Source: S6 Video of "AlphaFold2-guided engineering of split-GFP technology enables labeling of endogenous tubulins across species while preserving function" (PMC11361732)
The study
The authors design a split-GFP tag for tubulin. A short piece, GFP11 with flexible linkers (GFP11-i), is inserted in an internal loop of the tubulin; it can fluoresce only where the other piece, GFP1-10, is also made. They test the tag in C. elegans, HeLa cells and mouse oocytes.

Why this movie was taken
It is part of the tests of tissue-specific labelling in living C. elegans. It shows the mitotic germline of a tbb-2 (gfp11-i); glh-1::t2a::gfp1-10 worm, in which GFP1-10 is supplied in the germline. Green: endogenous β-tubulin TBB-2 (microtubules and any unassembled tubulin). Magenta: histone-mCherry (chromatin). Single panel, spinning-disk confocal, one frame every 3 s, 70 frames; the printed clock (min:s) runs from 0:00 to 3:27. No scale bar is visible in the frames shown. An orange arrow points to one cell; the video caption does not explain it, but it probably marks the cell to follow.

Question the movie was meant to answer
How do tubulin and chromatin in the indicated germline cell look over time, and do they change compared with neighbouring cells?

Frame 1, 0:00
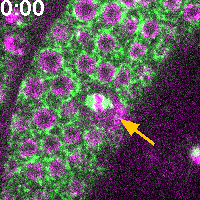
The distal *C. elegans* gonad holds a pool of germline stem and progenitor cells, kept dividing by Notch signalling from the somatic distal tip cell, as known from other work. The cells sit around a shared cytoplasmic core, yet usually enter mitosis individually. Here GFP1-10 made from the germline gene *glh-1* completes GFP11-tagged TBB-2, so the signal reports endogenous β-tubulin, both polymer and free dimer. The test is whether this tagged tubulin assembles into a working spindle that can move chromosomes.

Most germ cells are in interphase: histone-mCherry fills round nuclei around a darker centre, probably the large nucleolus, while TBB-2 stays outside the nuclear envelope in a diffuse cytoplasmic meshwork. The cell just beyond the arrow tip has instead entered mitosis. It has concentrated TBB-2 into two dense half-spindles on either side of a compact chromatin bar, which fits a metaphase plate seen edge-on. Its tubulin is far brighter than its neighbours' because microtubules are packed into a small spindle; higher expression is not needed to explain this. The chromatids are not visibly separated, so this cell is probably at or near metaphase, with anaphase the likely next step if the tagged tubulin functions normally.

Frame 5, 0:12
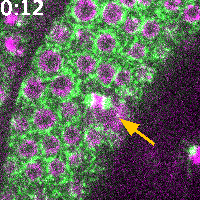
The dividing germ cell is at the end of metaphase, or just leaving it. TBB-2 stays in two dense half-spindles with a single histone bar between them, but over these 12 s the bar broadens along the spindle axis by about a fifth and its ends begin to look notched. The pole-to-pole distance grows by less than a tenth. Sister chromatids may be starting to loosen, although a slight roll of a tilted plate could also widen it, and no gap has opened.

A nearly steady outline need not mean static microtubules. In other spindles, tubulin subunits exchange within seconds to tens of seconds, so this one is probably turning over while opposing pulls on sister kinetochores act on the chromosomes. In these germline cells mitosis normally takes under 6 min from nuclear envelope breakdown to anaphase onset (PMC11706408). These labels report neither the spindle checkpoint nor cohesin, so they cannot show whether the cell is still held or already released.

The neighbours remain in interphase, with round nuclei that exclude TBB-2, so mitosis is still confined to this one cell among those around it.

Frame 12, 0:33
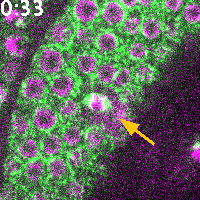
The germ cell is beginning to separate its sister chromatids while the spindle keeps its length. The histone-mCherry bar has kept broadening along the spindle axis since 0:12, and by about 0:30 to 0:33 it has two parallel lobes with a shallow, incomplete trough between them. The two lobes face the two TBB-2-rich half-spindles. Pole-to-pole length is unchanged over the same interval, so the chromatin is moving slightly closer to the poles, which fits a brief anaphase A step. The lobes still merge, so a tilted, broad plate is not yet excluded. Loss of cohesin after APC/C activation is the probable trigger, but nothing here reports it.

In the latest frames TBB-2 overlaps one end of the chromatin, leaving the histone clearest at the other end. Spindle microtubules arching over that end would produce this, as would a slight roll of the spindle through the thin optical section; in the merged view this overlap hides part of the split.

TBB-2 is sparse just outside the spindle compared with the interphase meshwork of neighbouring cells. Probably mitosis has reorganised microtubules into the spindle, although cell boundaries are unlabelled and this zone may partly lie outside the cell. The neighbours remain in interphase.

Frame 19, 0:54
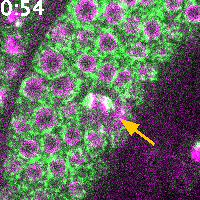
The germ cell is in anaphase and is now pulling its sister chromatids apart by moving its spindle poles apart. The shallow trough in the histone-mCherry at 0:33 deepens to a clear gap by about 0:42, and by 0:54 two masses lie apart, each pressed against a TBB-2-rich half-spindle. The two sets are about a third farther apart than at 0:33.

Spindle length, steady until about 0:36, grows by about a fifth by 0:54. The added length matches the added chromatin separation, so this phase looks like anaphase B, with the chromosomes carried by their poles. In this cell type, a rapid rise in spindle length is used to mark anaphase onset (PMC11706408), which here falls near 0:36. The underlying trigger is probably APC/C-driven securin loss, which frees separase to cut cohesin. TBB-2 between the chromatid sets is limited to an arc along one edge of the spindle, so a straight, dense midzone bundle is not yet visible.

A spindle containing tagged TBB-2 can therefore segregate chromosomes, although untagged tubulin, including the partly redundant β-tubulin TBB-1 known from other work, may share the load. Neighbouring cells remain in interphase, so anaphase is a local decision of this cell.

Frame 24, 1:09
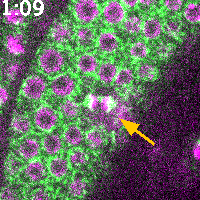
The germ cell continues anaphase, moving its chromatin sets and spindle poles apart together. Over these 15 s the distance between the two histone-mCherry sets grows by about a fifth and pole-to-pole length by about a tenth; in absolute distance the two gains are nearly equal. Each set therefore keeps its place just inside a TBB-2-rich pole, as expected if pole separation carries the chromosomes. The dark gap between the sets persists through the interval and deepens, which makes real segregation far more likely than a broad metaphase plate seen tilted.

A short, broad patch of TBB-2 now lies between the two half-spindles along one edge of the spindle. It is probably interpolar microtubules that will be left between the sets as they part, but it is not yet a compact midzone bundle.

In the one-cell *C. elegans* embryo the pole-to-chromosome distance also stays constant during anaphase (PMC10634869), so this germ cell may use a similar mode, although the force behind it cannot be read from these labels.

The neighbours stay in interphase, with TBB-2 outside intact round nuclei.

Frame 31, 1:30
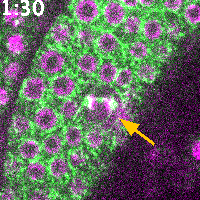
The germ cell is now clearly in anaphase B, lengthening its spindle and widening the gap between its chromatin sets at the same time. Between 1:09 and 1:30 the sets move about a fifth farther apart, and the poles separate by almost the same absolute distance. The brightest histone-mCherry stays against the TBB-2-rich poles, so shortening of the chromosome-to-pole distance adds little at this stage. A tilted metaphase plate would not lengthen the spindle in step with the chromatin gap, so that alternative is now unlikely.

Outward pulling on astral microtubules, sliding of antiparallel microtubules between the poles, or both could drive this elongation; motors and the cell cortex are unlabelled, so the movie cannot choose between them.

A thin band of TBB-2 now spans the two sides along one edge of the spindle, narrower than the patch seen there at 1:09. It may be an early midzone, where antiparallel microtubules overlap, but leftover spindle microtubules would look the same.

The neighbours remain in interphase.

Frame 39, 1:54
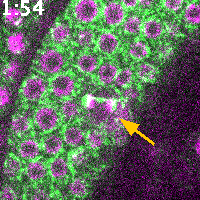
The germ cell is in mid-anaphase, still elongating its spindle while a bundle of midzone microtubules links its two chromatin sets. The thin TBB-2 band seen at 1:30 strengthens, and from about 1:39 it runs almost continuously between the two TBB-2-rich poles, with histone-mCherry densest just inside each pole. Its persistence favours an organised bundle over leftover spindle microtubules. In other *C. elegans* cells the PRC1-family crosslinker SPD-1 and midzone kinesins stabilise such bundles against the pull of the separating poles (PMC10634869); none is labelled here. Tagged TBB-2 evidently enters this array too.

Between 1:30 and 1:54 the chromatin sets move about a fifth farther apart and the spindle lengthens by about an eighth, again by nearly equal distances. The bundle must therefore lengthen as the poles part, by sliding, by growth at microtubule ends, or both.

A dim histone-mCherry patch with little TBB-2 lies to one side of the spindle, as it has since the start. It extends well away from the spindle axis, so it is more likely a neighbour's nucleus slightly out of focus than chromatin left between the sets.

No furrow can be judged without a membrane marker, and the neighbours remain in interphase.

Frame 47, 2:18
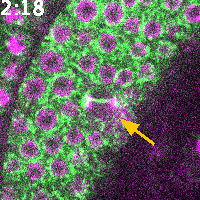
The germ cell is still pushing through anaphase, carrying its two chromatin sets farther apart along a narrow microtubule bundle. From 1:54 to 2:18 the sets separate by about another fifth, no slower than before, and the spindle lengthens by about a tenth. By 2:18 the TBB-2 bridge is a thin, distinct cable joining the inner faces of the two sets. It has stayed dense and narrow while being drawn out, so microtubule sliding has probably been matched by growth or rearrangement within the crosslinked midzone.

The TBB-2 cap outside the set nearer the arrow looks smaller, while the opposite pole stays dense. Spindle microtubules being lost at that pole would fit, although a small focus change could also shrink the cap. An ingressing cytokinetic furrow can compact such a bundle in other dividing cells, but no membrane is labelled and the cable alone cannot show one. The chromatin remains compact, with no sign of round daughter nuclei.

Beside a nucleus near the gonad edge, a TBB-2 patch fades by about 2:06; that nucleus stays round, so a focal shift is more likely than mitotic entry. The other neighbours remain in interphase.

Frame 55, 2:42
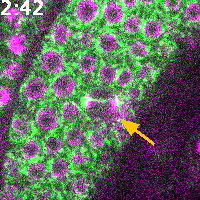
The germ cell is probably in late anaphase: its two chromatin sets are still moving apart, but more slowly. Between 2:18 and 2:42 their separation grows by about a tenth, roughly two thirds of the gain of the preceding interval, and the poles move apart with them. Segregation is therefore slowing rather than finished.

The TBB-2 cable stays continuous and no narrower. Its middle keeps nearly its earlier brightness, but the part toward the pole nearer the arrow becomes fainter from about 2:36. Microtubules may be leaving that side of the midzone first, while the crosslinked core survives; a tilt of that end out of the thin optical section would look similar. The same pole has a smaller dense TBB-2 cap than the opposite pole, which fits either reading.

Both sides of the cable are poor in TBB-2, and darker than the corresponding cytoplasm was early in the division, with no sign of the interphase meshwork re-forming there. The histone-mCherry sets are still compact, so round daughter nuclei have not yet appeared.

The neighbours remain in interphase; their small changes in nuclear outline fit focus drift.

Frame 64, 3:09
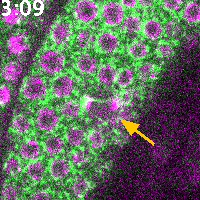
The germ cell is probably moving from late anaphase towards telophase, as chromosome movement comes almost to an end and the microtubule arrays that separated its chromosomes begin to thin. The two histone-mCherry sets gain only about a twentieth in separation between 2:42 and 3:09, so segregation is approaching its plateau. A TBB-2 cable still joins them clearly up to about 3:00, then is much fainter by 3:06 to 3:09, most of all toward the pole nearer the arrow.

TBB-2 also fades at that pole, until it is hard to tell from the meshwork beside it, while the opposite pole stays dense. Spindle disassembly as Cdk1 activity falls could explain both losses, but it would not by itself predict such asymmetry. A nearby nucleus beside the fading pole also loses definition, so that end has probably tilted or drifted partly out of focus.

Neither chromatin set has become a clear round nucleus, and the interphase TBB-2 meshwork has not visibly re-formed between them. The neighbours remain in interphase.

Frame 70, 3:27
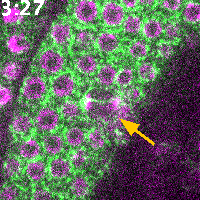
The germ cell ends the movie in late anaphase or approaching telophase, with chromosome movement essentially stopped and a faint midzone cable still linking the two sets. From 3:09 to 3:27 the histone-mCherry sets keep their spacing to within the measurement noise and stay compact, without forming round nuclei.

The TBB-2 cable can be followed, with some flicker, to 3:27, but it does not regain its brightness of 2:42 and stays weakest toward the pole nearer the arrow, where the TBB-2 cap also remains faint. Partial loss of midzone and polar microtubules would explain this, and a lasting focus tilt at that end could contribute. A crosslinked midzone probably outlasts chromosome movement to support cytokinesis, as in other cells. In the *C. elegans* germline cytokinesis is incomplete and leaves cells connected (PMC9669650), but no stage of it can be seen here.

By 3:24 to 3:27 a faint TBB-2 arc leaves the pole farther from the arrow and skirts the tubulin-poor zone: perhaps astral microtubules, perhaps a neighbour's meshwork.

Across the movie, tagged TBB-2 entered a spindle that separated chromosomes, while the surrounding germ cells stayed in interphase.

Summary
Germline stem and progenitor cells in the distal gonad enter mitosis largely one by one, and here one divides among interphase neighbours. GFP1-10 completes tagged TBB-2 within germ cells, so the signal reports endogenous β-tubulin. At 0:00 the cell had a metaphase-like spindle, with one chromatin bar between two TBB-2-rich half-spindles. The bar broadened from the first seconds, showed two lobes by 0:33 and had a clear gap by about 0:42. From about 0:36 the spindle lengthened steadily. A TBB-2 midzone band appeared by 1:30 and ran continuously between the poles from about 1:39. Separation slowed after 2:18 and levelled off by about 3:09; the cable and the pole nearer the arrow faded from about 3:00.

Pole-to-pole distance more than doubled, from just under one neighbouring nuclear diameter to about two, although the fading pole makes the last values less certain. From 0:33 the chromatin stayed at a nearly constant distance from the poles, so most segregation was anaphase B. Loss of cohesin probably released the sisters. Telophase nuclei and completed cytokinesis were not seen.

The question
The movie answers this clearly for one cell. Its tubulin reorganises from a compact bipolar spindle (0:00) into two poles linked by a cable (1:54, 2:42) that is fainter at 3:27, while its chromatin goes from one bar (0:00) to two lobes (0:33) and then two compact, separating sets (0:54, 1:30). Neighbouring germ cells keep round nuclei surrounded by a TBB-2 meshwork, with only small changes that fit focus drift. The arrow tip lies beside the dividing cell rather than on it, but no other nearby cell shows such a change.

The movie answers only partly whether tagging is harmless: tagged TBB-2 enters a spindle that segregates chromosomes, but there is no untagged control and the division does not finish.

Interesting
1. Chromatin separation more than doubles between 0:54 and 2:42, and the poles move apart by almost the same distance. Only the first step, before about 0:33, occurs without spindle lengthening. A constant pole-to-chromosome distance is also known in the one-cell embryo (PMC10634869), where forces inside the spindle may still do much of the work. About 70% of the outward movement is at the pole nearer the arrow, so the pull or the resistance may be unequal. I am confident of the elongation in this plane but not of its cause. Tracking poles and kinetochores in 3D, then severing the midzone by laser, would test it.

2. TBB-2 on both sides of the cable falls by about a quarter to a third during the division and stays low through 3:27, while neighbouring cytoplasm does not dim. The dividing cell may hold little free tubulin there, delaying return of the interphase meshwork. My confidence is low to moderate, because cell borders are unlabelled. A membrane marker, z-stacks and longer imaging would show whether this zone belongs to the cell and when it refills.

3. A dim, histone-positive, TBB-2-poor patch lies beside the spindle and fades by about a quarter during the movie, though the tissue as a whole does not bleach. It could be an out-of-focus germ nucleus drifting away, or a somatic gonad nucleus whose cell lacks GFP1-10. My confidence is low. Z-stacks with distal tip cell and sheath markers would distinguish these.

